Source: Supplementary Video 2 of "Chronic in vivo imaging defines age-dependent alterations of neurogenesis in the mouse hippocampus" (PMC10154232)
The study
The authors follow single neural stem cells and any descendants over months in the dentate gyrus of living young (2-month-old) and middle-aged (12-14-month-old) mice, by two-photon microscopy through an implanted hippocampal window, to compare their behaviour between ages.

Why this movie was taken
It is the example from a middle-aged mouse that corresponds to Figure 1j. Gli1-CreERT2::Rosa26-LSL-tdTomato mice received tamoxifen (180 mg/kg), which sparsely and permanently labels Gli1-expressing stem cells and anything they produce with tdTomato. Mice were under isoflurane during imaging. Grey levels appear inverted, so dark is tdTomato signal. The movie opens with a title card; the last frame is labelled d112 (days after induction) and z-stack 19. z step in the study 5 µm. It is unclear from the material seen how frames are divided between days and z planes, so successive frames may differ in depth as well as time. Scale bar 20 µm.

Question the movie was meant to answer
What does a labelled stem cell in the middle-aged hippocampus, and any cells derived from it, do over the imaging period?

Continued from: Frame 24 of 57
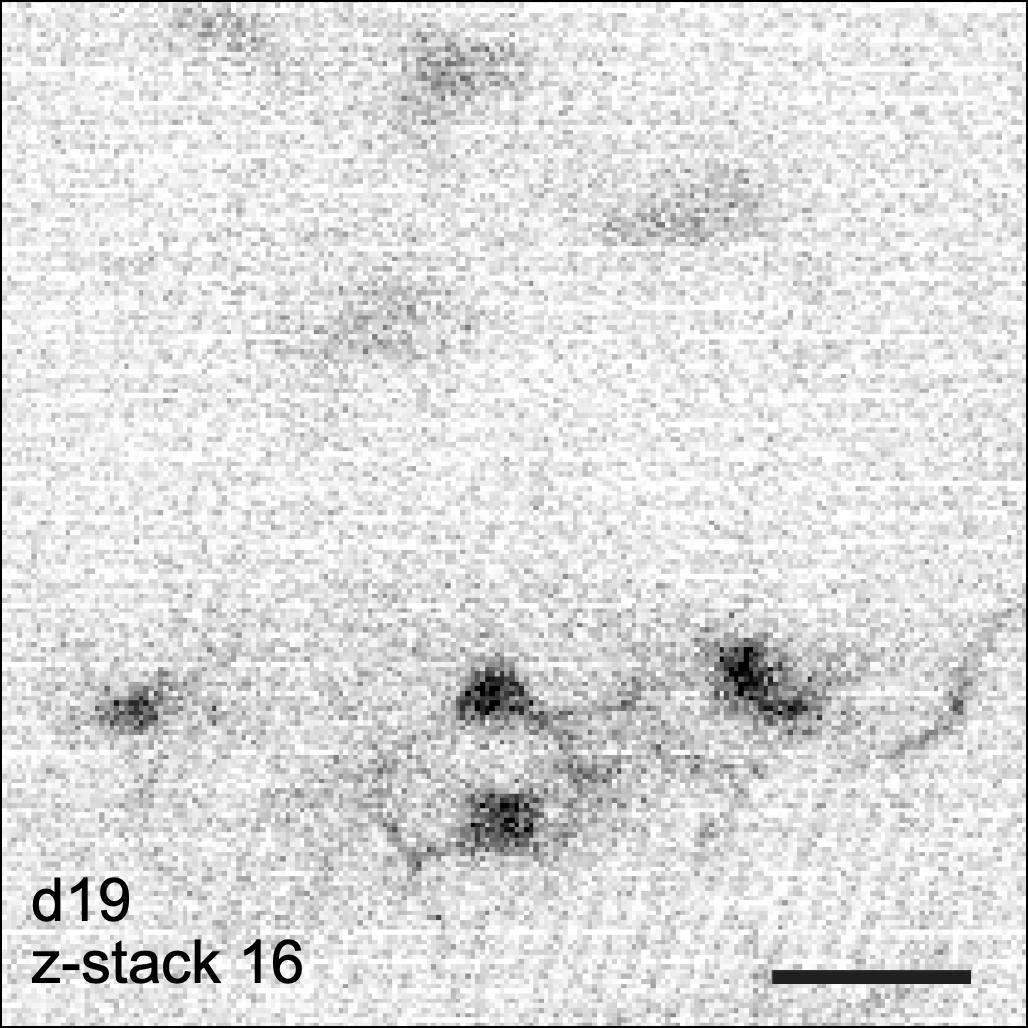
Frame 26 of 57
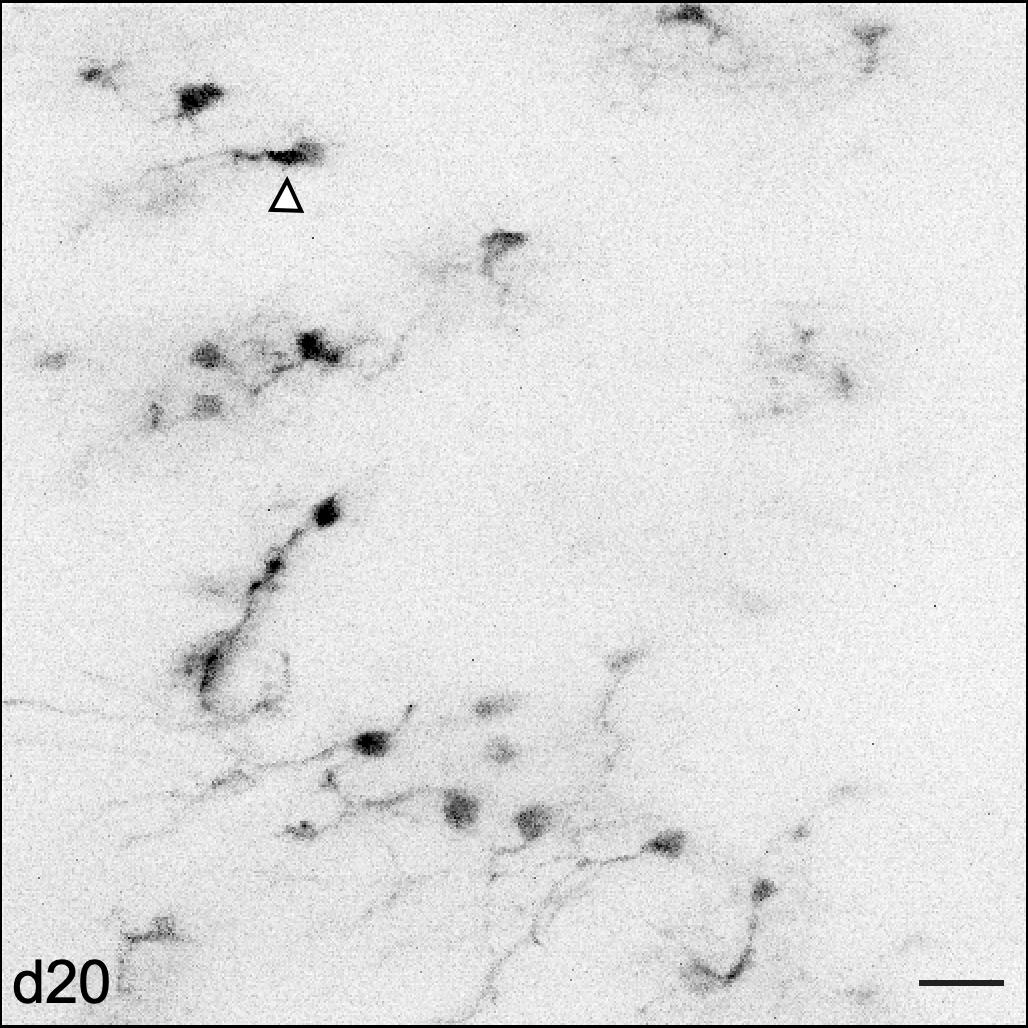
The marked stem cell shows no clear change of state between days 19 and 20: it keeps its place and its branching radial process, and no separate daughter soma appears beside it. The last plane seen on day 19, 5 µm deeper, shows only fading haze where its body was, making a daughter directly below less likely. On day 20 the dense tapered part still leads into a paler lobe on the side away from the process, as expected if a slanted shaft base overlaps a deeper soma. In other work these cells can complete a cycle in roughly a day, so one unchanged day fits quiescence but does not prove it; tightly apposed sisters remain possible.

The nearby labelled group persists too, with its close pair still about 12 µm apart. Neither visible migration nor loss marks them as short-lived progeny, though one day is too brief to settle their identity.

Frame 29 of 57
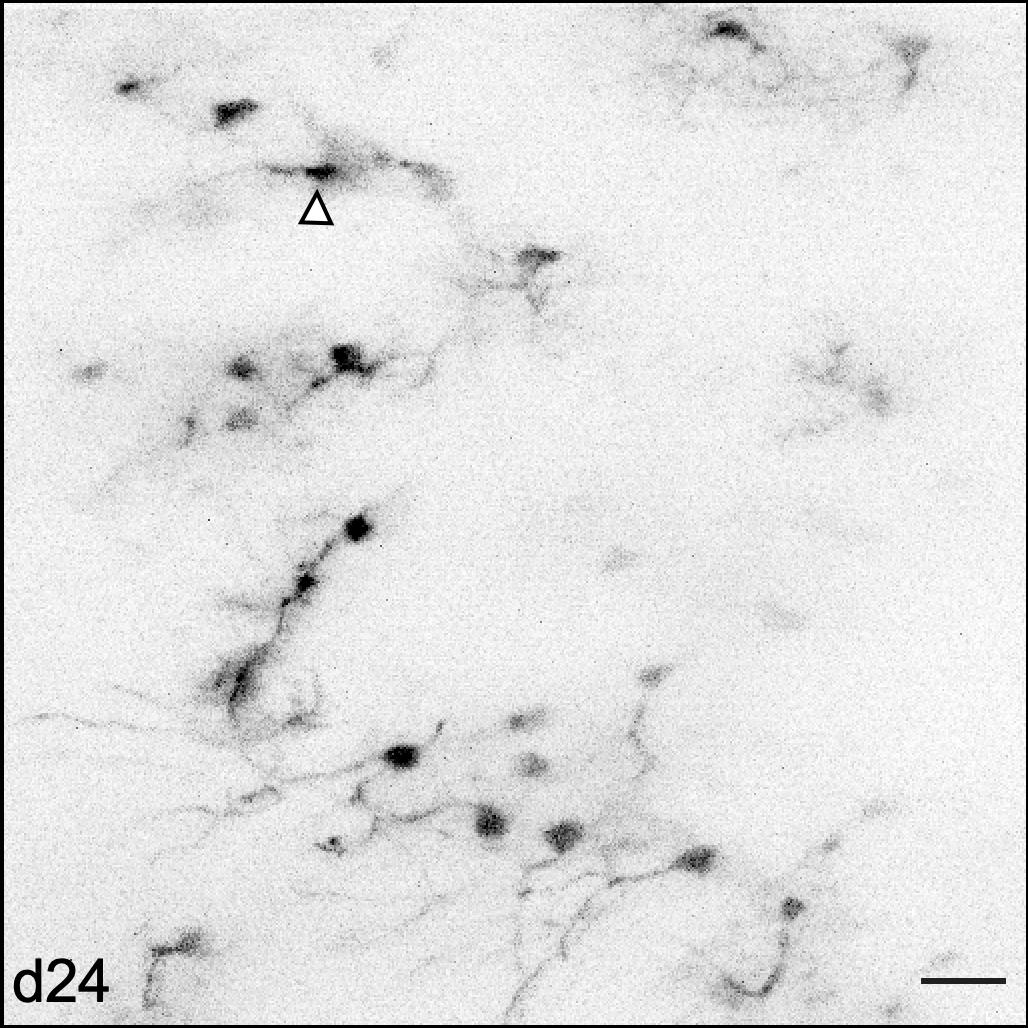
A daughter probably becomes visible beside the marked stem cell between days 20 and 24, on the side away from its radial process. On day 21 a faint strand already reaches nearly 30 µm that way. On day 22 a pale body about 8 by 6 µm appears along it, about 13 µm from the dense soma. By day 24 the strand is stronger and beaded, reaches about 33 µm and ends in a curved, thicker patch, while a second, fainter strand rises from the stem cell toward its nearest labelled neighbour.

The strand gains signal more than length, and nearby arbors also look sharper on day 24, so steady growth is not shown. A body with a process in this position fits a non-radial progenitor: in the authors' companion example, the cell they mark as non-radial progeny lies on the same side of its stem cell. Labelled material was already here on days 16-18, so the birth may be earlier. The stem cell's own process with a swelling on it remains possible, because no cleavage is seen.

The radial process remains, though fainter distally. Other labelled cells keep their positions, and one long-process neighbour even keeps the same swelling along its shaft, so the change looks local.

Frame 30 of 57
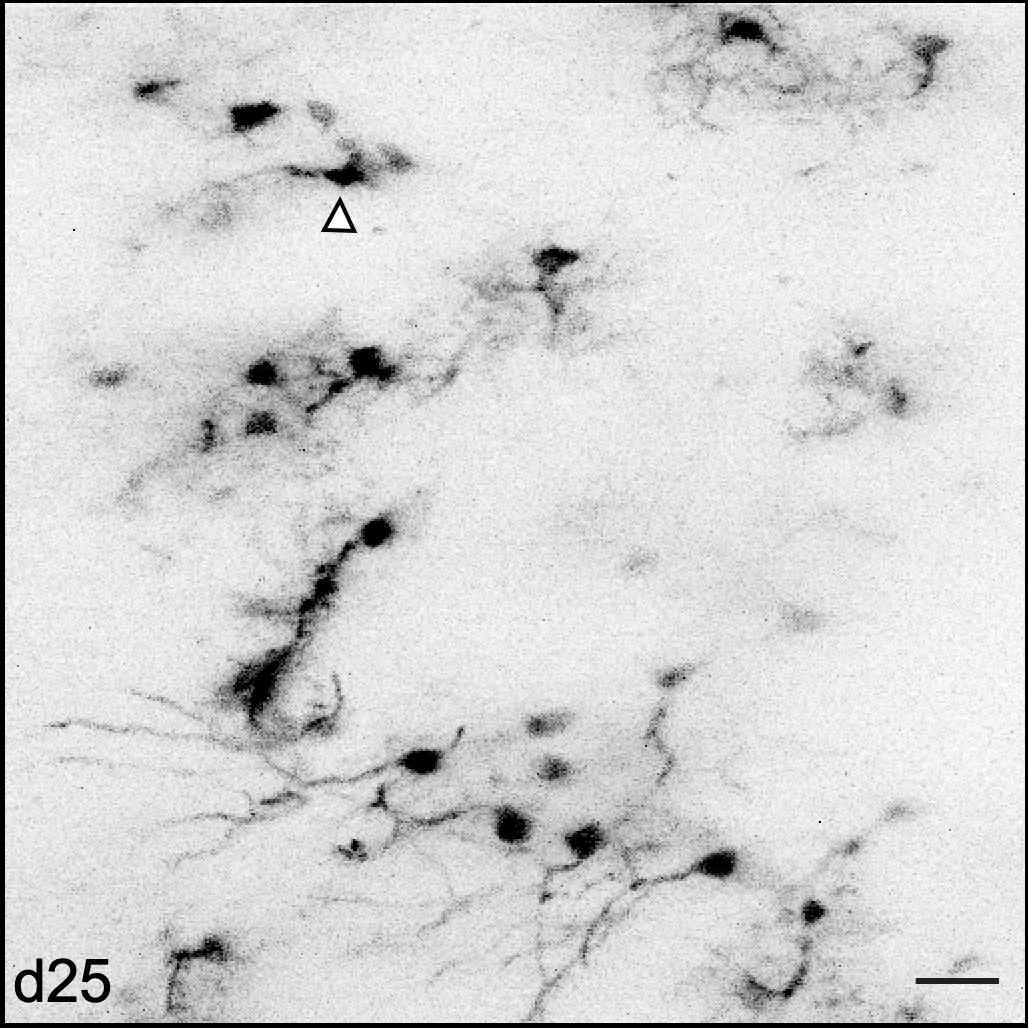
The presumed daughter stands out on day 25 as a distinct body about 8 by 6 µm, about 12 µm from the stem cell's dense soma and in the same place as the pale body of day 22. Most of the strand beyond it has faded within a day, although labelled cells elsewhere look stronger and sharper, so dimmer imaging does not explain the loss; the process withdrew or left the focal plane. Rapid extension and withdrawal would suit a motile progenitor.

A second rounded spot, about 8 by 5 µm, now lies about 16 µm from the stem cell toward its nearest labelled neighbour. It sits at the end of the fainter strand seen on day 24, and its tapered side faces a short lobe rising from the dense body. That alignment makes a second daughter, or the swollen tip of a process from this clone, more likely than an unrelated cell, though the neighbour's own process could also pass here.

Division has become the better explanation, but it is still inferred from new bodies rather than seen. The stem cell keeps its radial process, and the other labelled cells keep their arrangement.

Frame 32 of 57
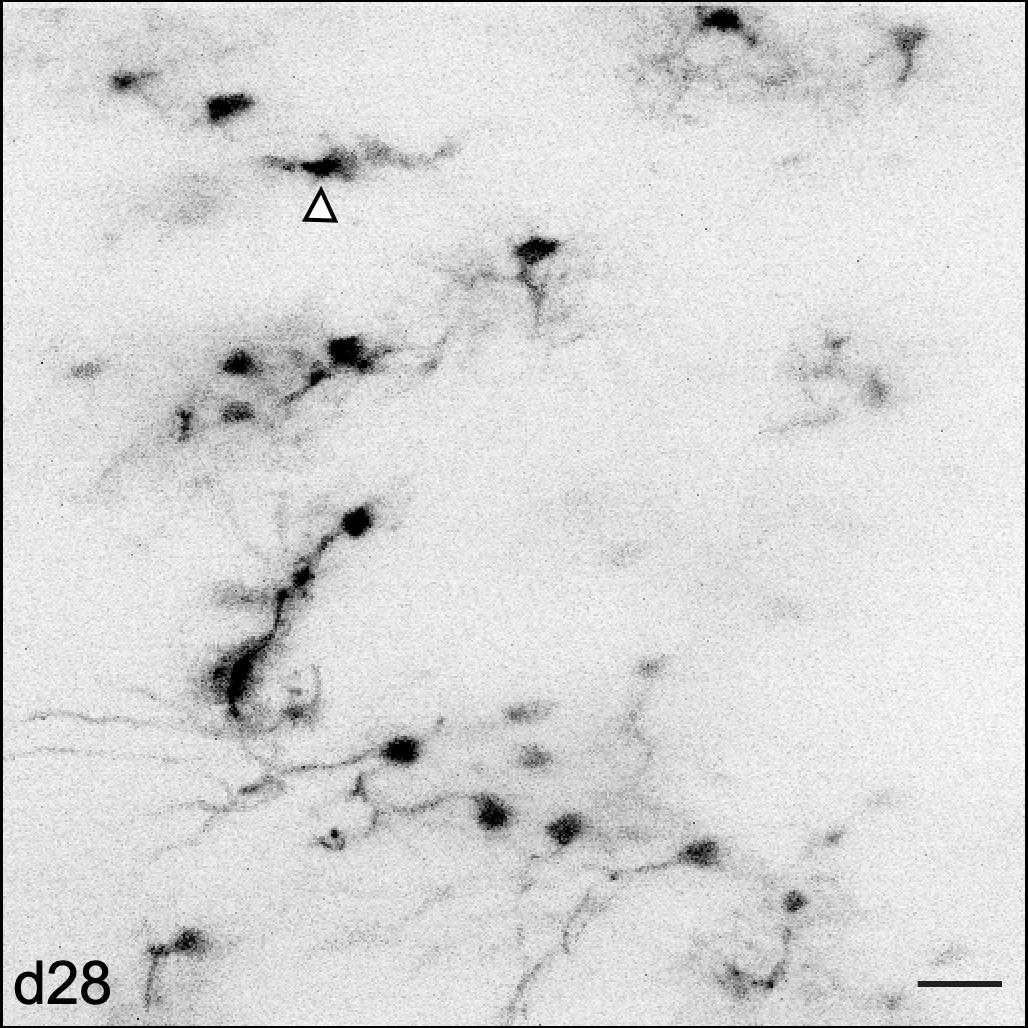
The presumed daughter keeps its place about 12 µm from the stem cell from day 25 to day 28, while its outer process changes course. The body stays about 8 by 6 µm on all three days, which suits a soma better than a passing swelling. Beyond it only a faint strand, to about 27 µm, remains on day 26. By day 28 the strand again reaches beyond 30 µm and ends in a thickening, but this end turns away from the neighbour toward which it curved on day 24. A redirected tip suggests an exploring process that withdraws and regrows, although a change of depth could contribute. Whether the far thickening is a process tip or another small cell is not resolved.

The separate rounded spot of day 25 is absent on days 26 and 28, while similarly faint somata elsewhere remain visible. It may have been a daughter that died within a day, or a process tip that withdrew; movement out of focus is also possible.

The stem cell keeps its dense body and a short length of radial process. The other labelled cells keep their arrangement, and fine branches fade across several of them, so the weaker far end of its radial process need not mean retraction.

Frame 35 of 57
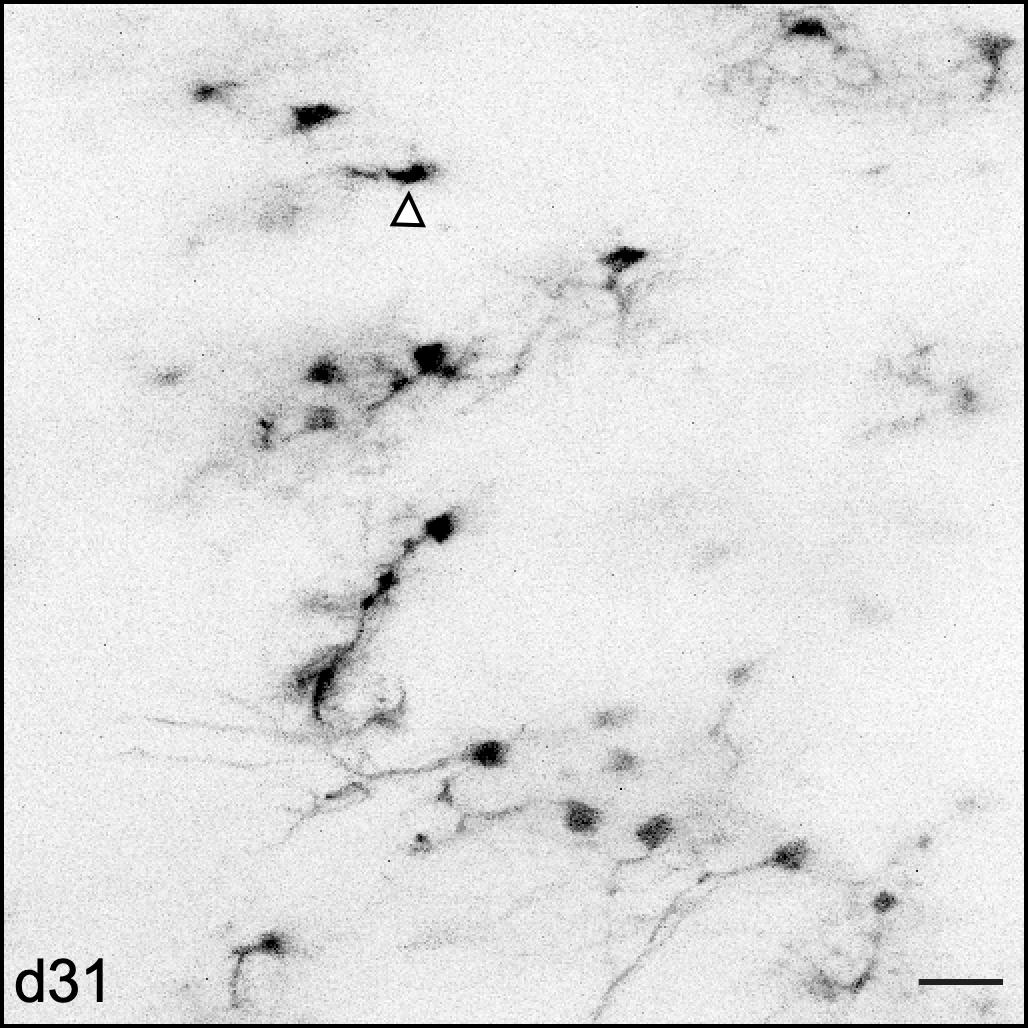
The marked cell's opposite-side progeny disappears, probably because it died. On day 29 the pale body still lies about 12 µm from the stem cell, and its extension now thickens about 27 µm out and runs beyond 40 µm, bending toward a labelled neighbour. By day 30 body and extension are gone. Two compact spots, about 5.5 by 3 µm and more strongly labelled than the pale body had been, lie along the former path, about 23 and 36 µm from the stem cell's soma. By day 31 these are gone too.

Replacement of a body and process by dense remnants that clear within about a day fits apoptosis followed by microglial removal; in other work most newborn cells here die within days and microglia rapidly engulf them (PMC7044727). Neither death nor microglia is labelled in this movie. The two remnants could be fragments of one cell or two dying cells. Retraction of a beaded process or movement out of focus remains possible, but neighbours keep their somata and many processes, so general dimming is unlikely.

The division was never resolved. The dense cell keeps its radial process, consistent with a surviving stem cell.

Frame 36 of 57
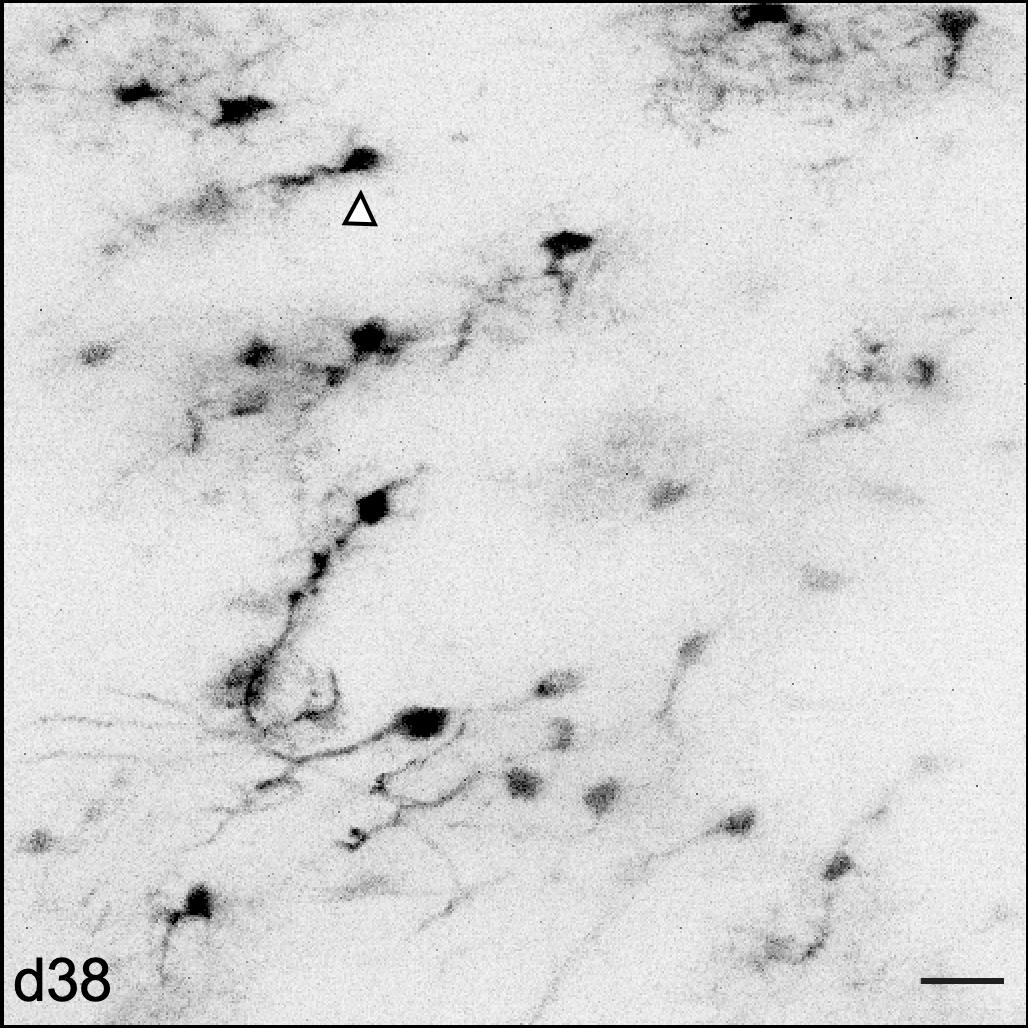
The marked stem cell survives the week from day 31 to day 38 and keeps its radial identity. Its soma now looks compact and rounded, and its process runs through a dense shaft segment toward finer distal material. Labelled signal continues for about 60 µm along this line, but only the first 20-25 µm is clearly its shaft: the paler patch beyond coincides with the weakly labelled second cell found beneath its branches on day 19, and the most distal strand is probably that cell's process. Both were faintly present on day 31, so better alignment with the focal plane explains their strength more simply than growth. The preserved shaft suggests that the cell has not differentiated. It fits a return to quiescence, which dividing stem cells make more often as mice age (PMC8110946).

On the opposite side, the pale body and strand have not come back. Only a faint speck lies about 24 µm away, too small to be a soma, which supports lasting loss of the progeny, though a daughter at another depth could still be missed.

Labelled neighbours keep their arrangement, and one retains the swellings along its shaft. Another, whose long process is unchanged, has a larger, elongated soma, about 13 µm against 8 µm before. It could be growing before division, but other somata also appear stronger, so a focal shift is equally plausible.

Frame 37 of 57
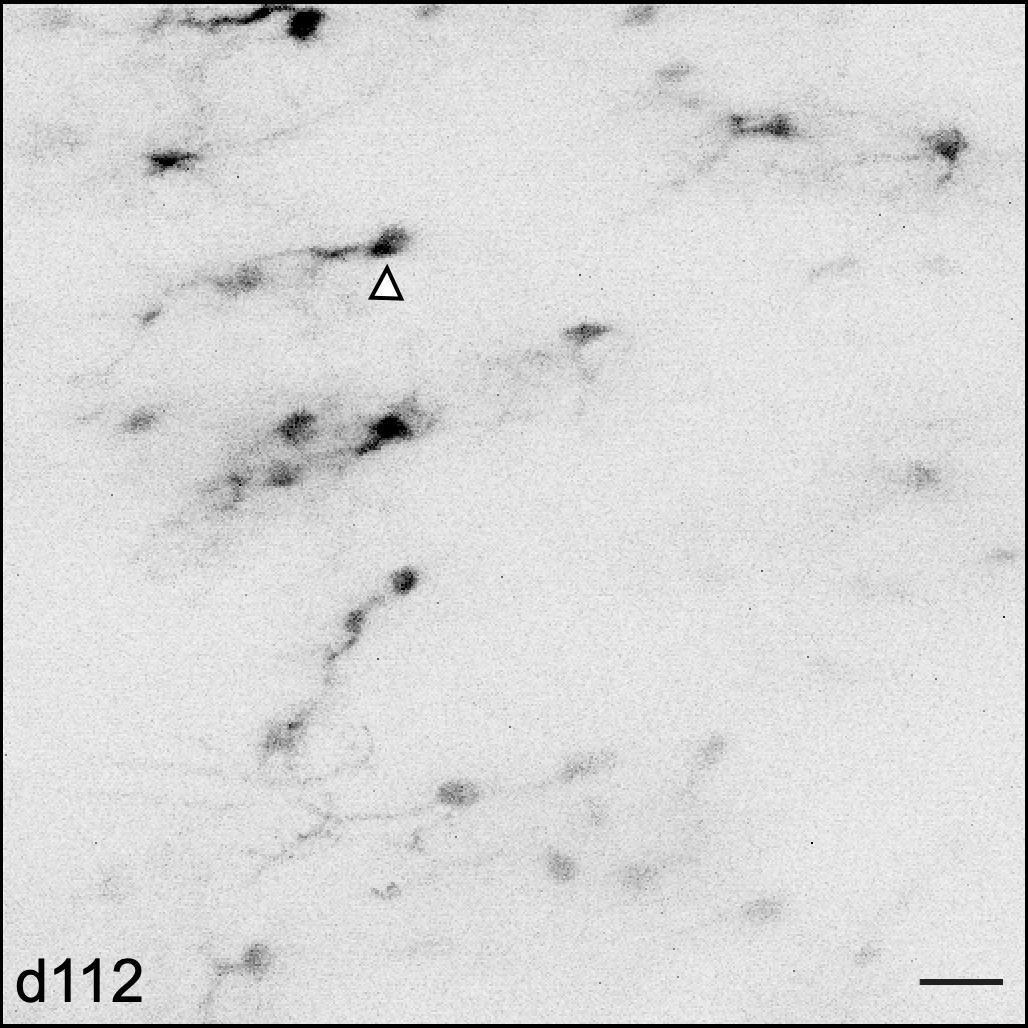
The marked stem cell has survived 74 more days with its radial form intact: its soma still carries a dense shaft segment leading toward finer distal material. A cell that had become a neuron or been used up in division would probably have lost this architecture, so long-lasting quiescence or a return to it after self-renewal both fit, and the gap in imaging could hide a division. The paler patch beyond the shaft and the thin strand past it keep the position of the weakly labelled second cell and its process, so that cell has probably persisted too.

The marked body again shows a dense part and a paler lobe, much like day 19, which suggests an overlapping shaft base and deeper soma, though an apposed daughter remains possible. The progeny on the opposite side are still absent, strengthening the case for their lasting loss.

Most labelled neighbours persist, but the one about 30 µm from the marked cell is missing. Cells on either side of its place remain clearly labelled, so general dimming does not explain its absence; it may have died, moved or left focus. The neighbour whose enlarged soma I suggested might precede division keeps its long process, with no new adjacent soma. Weaker signal across several cells probably reflects imaging depth, since the recombined reporter is permanent.

